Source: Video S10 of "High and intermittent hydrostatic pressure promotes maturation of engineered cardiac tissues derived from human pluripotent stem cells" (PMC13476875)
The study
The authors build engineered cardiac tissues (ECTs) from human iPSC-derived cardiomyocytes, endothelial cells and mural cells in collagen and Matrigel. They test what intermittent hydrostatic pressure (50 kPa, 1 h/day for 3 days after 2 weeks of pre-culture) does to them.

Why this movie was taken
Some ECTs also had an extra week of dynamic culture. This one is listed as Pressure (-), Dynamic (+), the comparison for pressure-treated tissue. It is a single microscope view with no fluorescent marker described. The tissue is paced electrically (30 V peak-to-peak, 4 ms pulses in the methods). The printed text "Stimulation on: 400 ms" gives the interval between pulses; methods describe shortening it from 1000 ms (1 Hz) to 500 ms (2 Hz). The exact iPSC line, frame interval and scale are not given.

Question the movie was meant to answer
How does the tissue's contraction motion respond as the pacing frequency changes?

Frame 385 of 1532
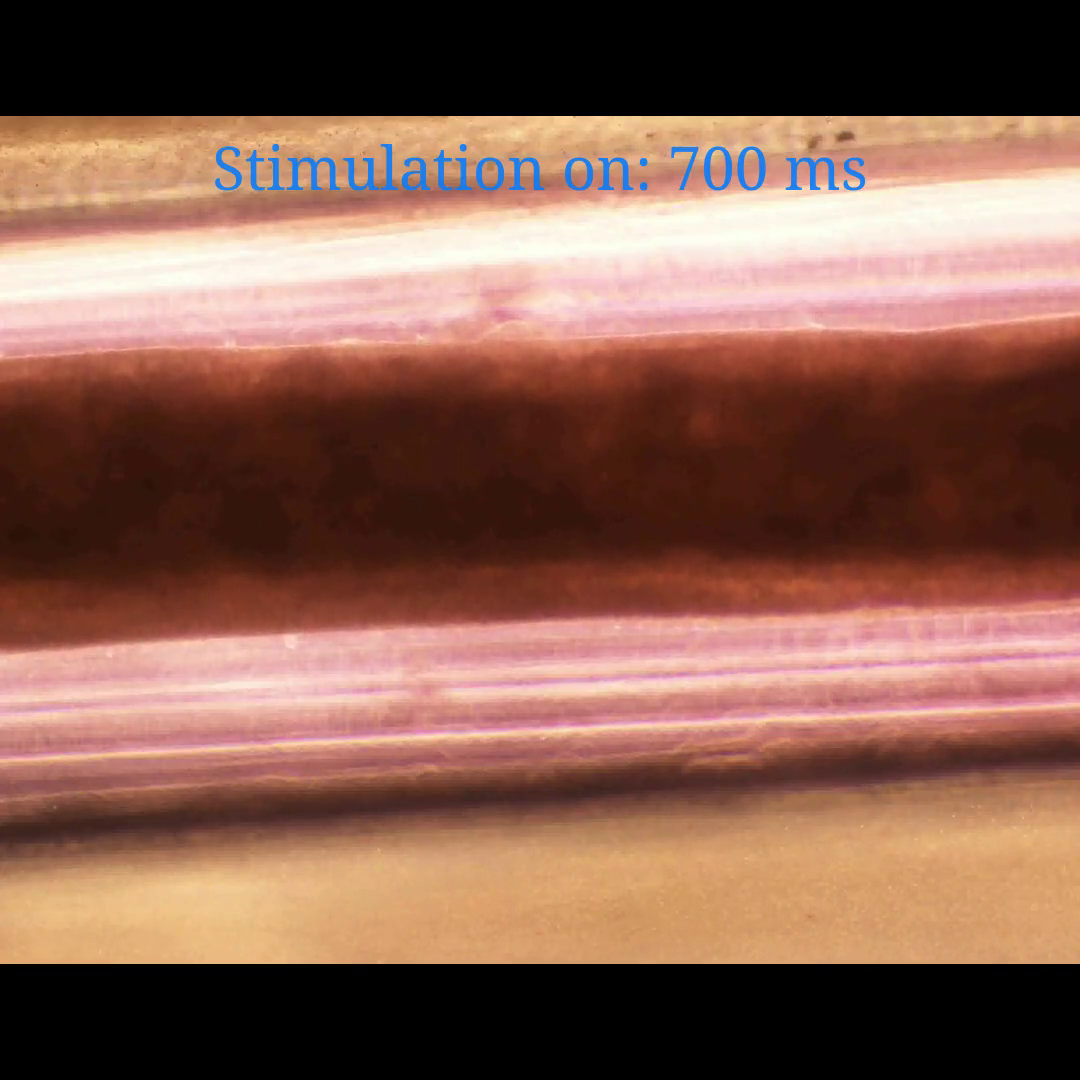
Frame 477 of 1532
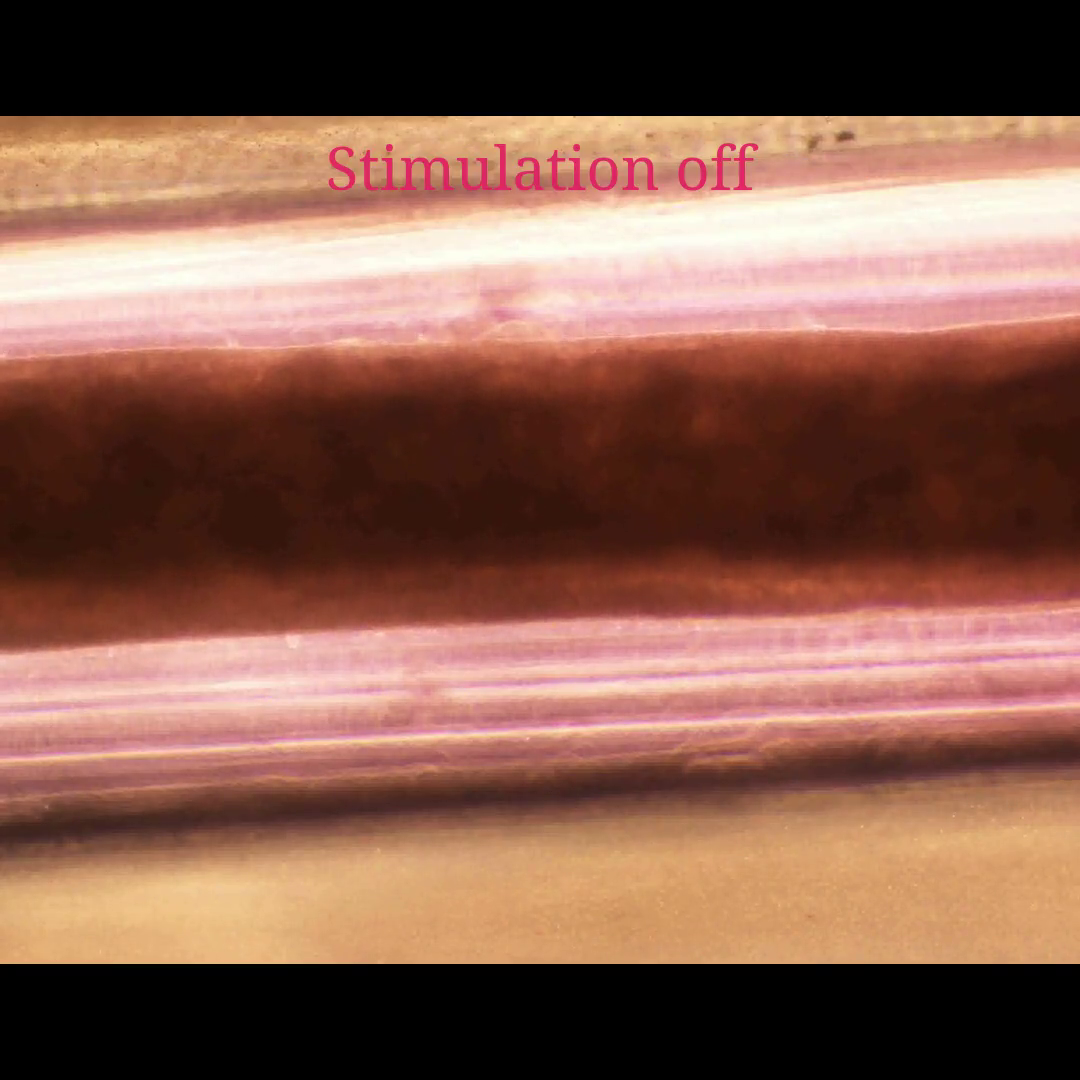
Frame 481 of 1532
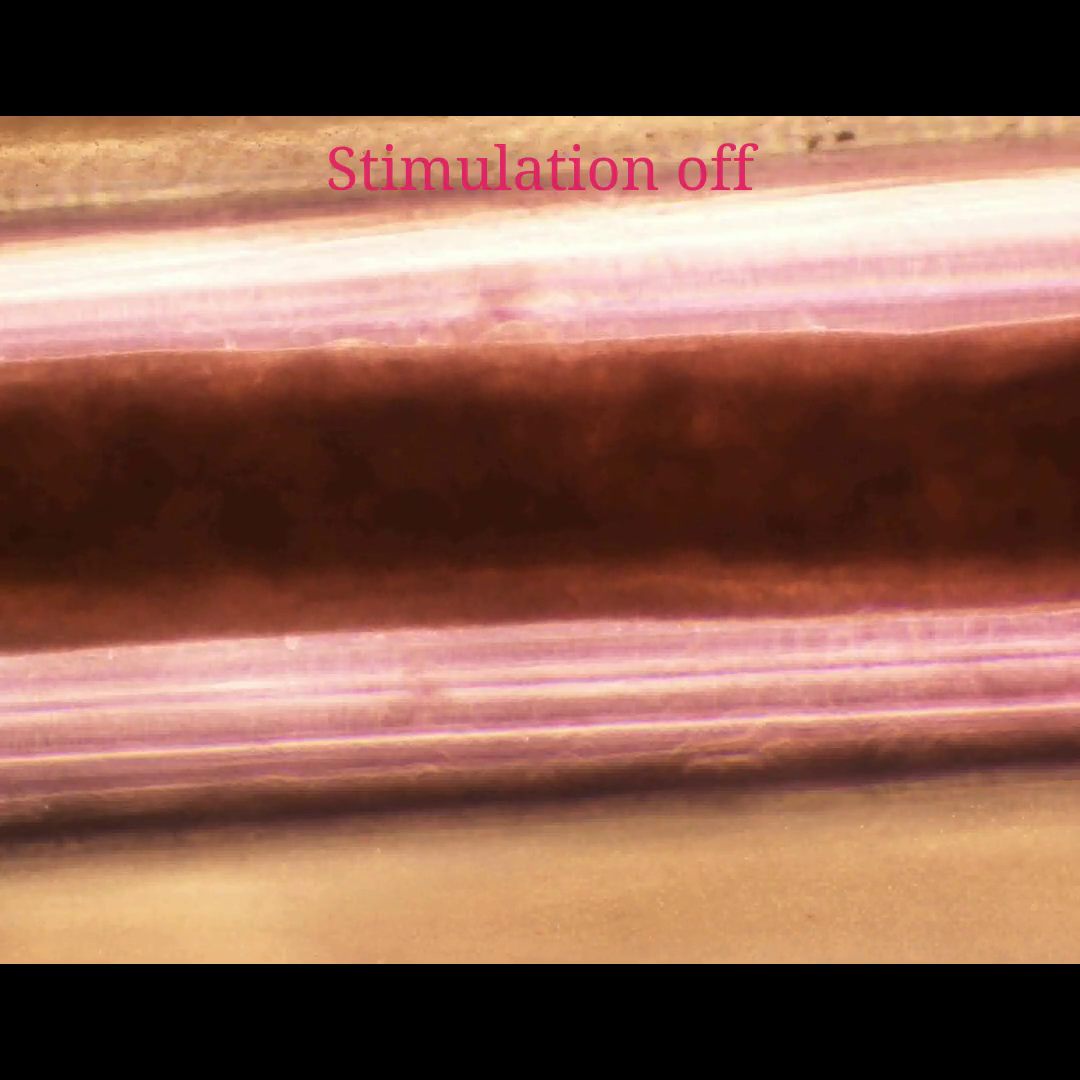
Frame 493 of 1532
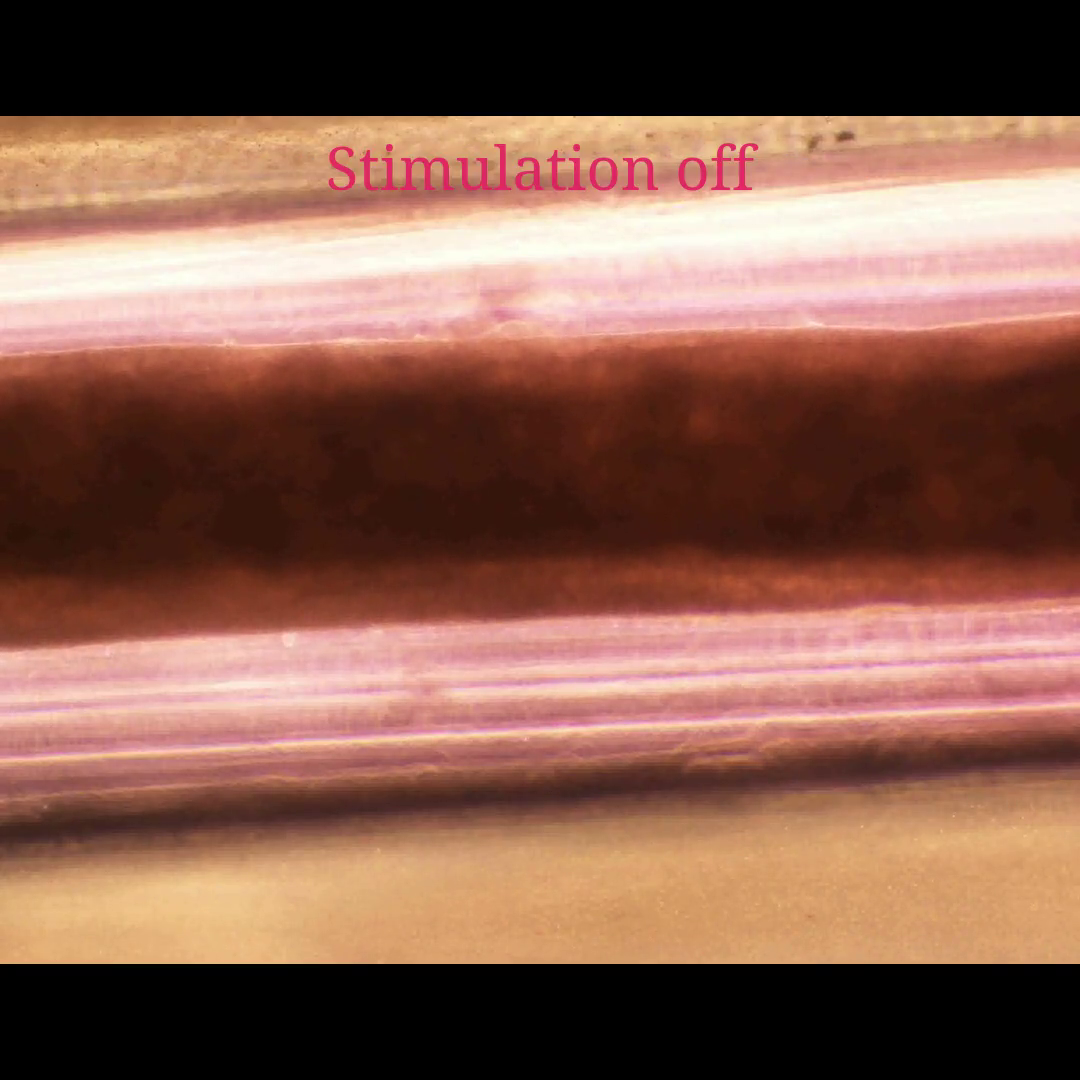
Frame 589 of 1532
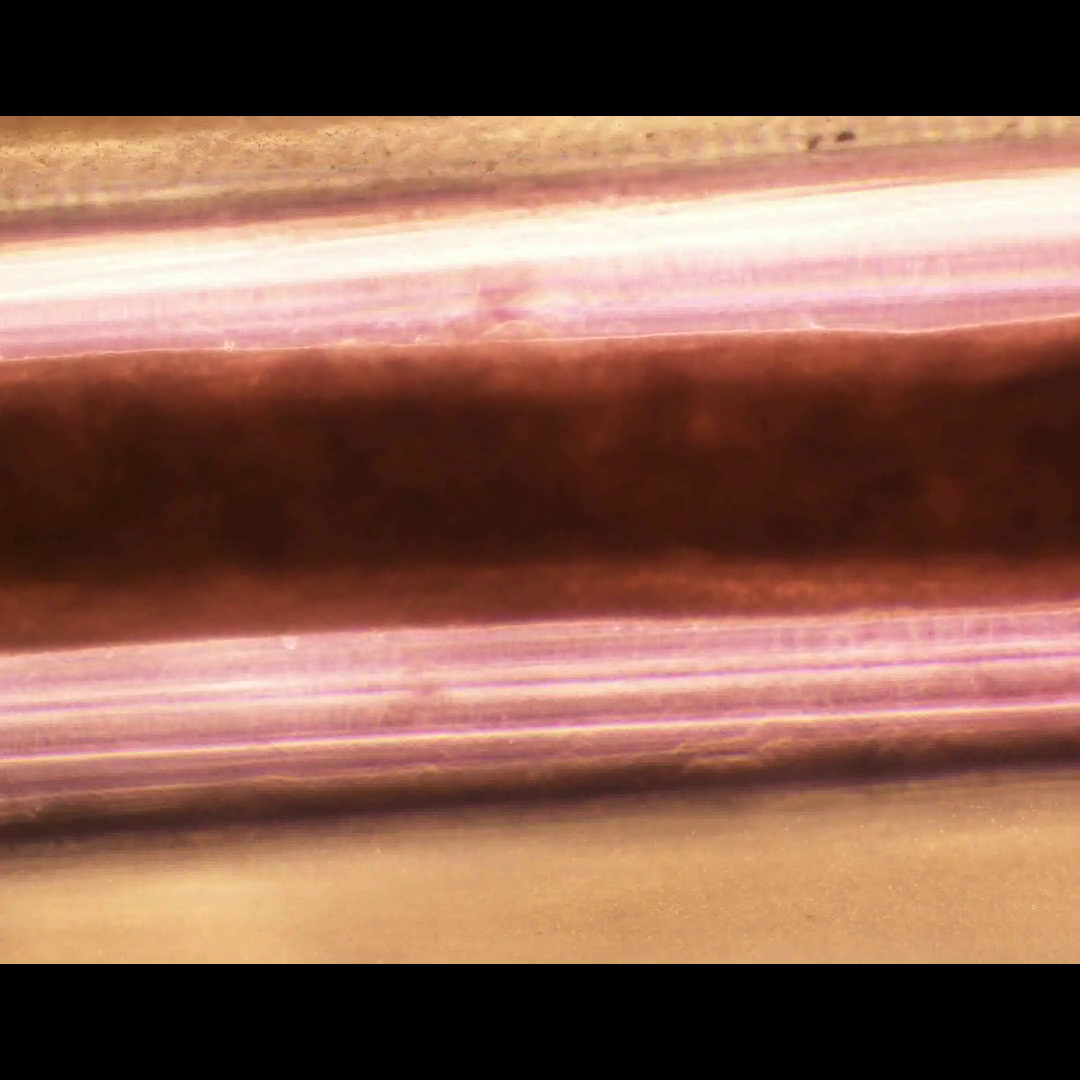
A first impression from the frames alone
Partly fused double contraction with a held plateau while the label reads stimulation off. Seen: two strong contractions peak 15 frames apart (about 529 and 544). The cable then stays at about two-thirds of peak displacement for about 20 frames and lets go slowly, with the largest lengthwise particle slide up to that point. Neither the spontaneous nor the steady paced beats show a ripple-free hold like this. Established: the long refractory period of cardiac muscle normally prevents tetanus-like summation, so a hold needs repeated early excitation, a prolonged action potential or prolonged calcium elevation. Inference: either a burst of short-interval pulses while the stimulator was reset, or triggered activity with an early-afterdepolarisation-like plateau. Regions contracting out of phase could also look like a hold in this segment. The background mentions no such event.

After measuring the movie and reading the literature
Heart tissue beats twice, then relaxes late
Once, between two pacing runs, a lab-grown strip of human heart tissue contracted twice within half a second and stayed partly displaced for about 0.7 s, with its edge and its interior out of step; the cause was not recorded.

What cannot be tested comes first: the film has no voltage, calcium or pulse record and shows only part of the strip, so the electrical cause of this event stays open. It happened once, in 1 of 4 off-gaps of this movie and in 0 of 3 other movies opened.

The motion itself is real. Just before the 600 ms train the upper edge peaks at frames 529 and 544, then stays at 59-68% of peak until about 568 and releases by 583. At 33 ms per frame the hold lasts about 0.7 s. It stays above half peak for 42 frames, against 9-15 in 6 of 6 isolated beats. Background patches stay still.

The first reader saw a held, partly fused contraction of the whole visible segment. A closer look divides it. In 8 of 8 columns the edge drops to 36-57% of its first peak between the beats, whereas the interior drops only to 77-96% and then holds near its peak. The parts are out of step, so no single trace describes the tissue. The interior is dark and relaxes less even in normal beats, which weakens this.

Was it paced? The upstrokes are 483 ms apart and 7-8 frames off the following 600 ms grid, whose scatter is 0.73 frames. Steady pacing at 700-500 ms gives little lengthwise slide (0.13-0.70 px, 37 of 37 beats); isolated beats give 1.09-2.47 px (6 of 6); the 2 event beats give 3.19 and 1.77 px. mmc12 shows a similar split, 55 of 58 against 10 of 10. Against this, 3 of 11 beats at 400 ms exceed 1.09 px, and 3 of 4 first-of-train beats also have large upstroke slide. Slide therefore favours an irregular beat but does not rule out a pulse, and 483 ms is close to a 500 ms setting.

I judge an unpaced, uneven double activation most likely (about 55%), then a stimulator transient (about 25%), then a prolonged action potential or calcium elevation (about 18%). These causes are inferred.

The authors' Figure 6C, Pressure (-) Dynamic (+), plots the event as a double peak and falling shoulder, without comment in the text read. Figure S15B shows broad raised excursions in diseased tissue, also unremarked. The nearest paper opened, PMC13710728, maps drug-provoked afterdepolarisations and brief reentry in human tissue strips; PMC4160570 reports drug-provoked aftercontractions in rat tissue. What remains new is one event, with no drug described and an edge/interior mismatch: a modest caution about reading motion traces.

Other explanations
1. Stimulator transient while the interval was reset: about 25%. For: it directly precedes a train; labels are not a pulse log (regular beats by 172 while text says off at 184); 483 ms is near a 500 ms interval; first-of-train beats can slide widely (3 of 4). Against: off the 600 ms grid; no beat follows for about 47 frames. A very short burst is not excluded.
2. Prolonged action potential or calcium elevation, afterdepolarisation-like, in all or part of the tissue: about 18%. For: the interior holds at 83-102% of its first peak, close to one long contraction. Against: a uniform plateau does not predict a clear edge dip or the largest slide on release. A regional plateau would overlap with the best explanation.
3. Image artefact: about 2%. Against: still background, moving frames, and the authors' own trace shows it.

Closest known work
Nearest: PMC13710728 (opened at keyword passages). Human iPSC engineered heart tissues under hERG block with low K/Mg show heterogeneously propagating early afterdepolarisations, wavebreak, short reentry (median 0.4 s) and loss of capture. Same: brief irregular, regionally uneven activity. Differs: drug-provoked and electrically mapped.
PMC4160570 (opened at passages): rat engineered heart tissue with 4-aminopyridine, aftercontractions in the relaxation phase of prolonged twitches. Same: a second contraction before relaxation. Differs: rat, drug, repeated, mechanism tested.
PMC5805275 (opened at passages): MUSCLEMOTION method; no matching event in the passages read.
PMC10604593: abstract opening only.
Left as new: one such event with no drug described, with an edge/interior mismatch visible in plain video.

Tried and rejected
Drift and freeze rejected. Automatic label reading failed, so label times were read by eye. First tracking script crashed. Local strain too noisy. Slide as proof of no pulse rejected: first-of-train and 400 ms beats overlap. My first draft's 0.5-0.6 s upstroke gap replaced by 483 ms. No matching 500 ms control for the edge/interior ratio was computed. Eight literature searches gave no report of this exact event in the titles and abstracts shown.

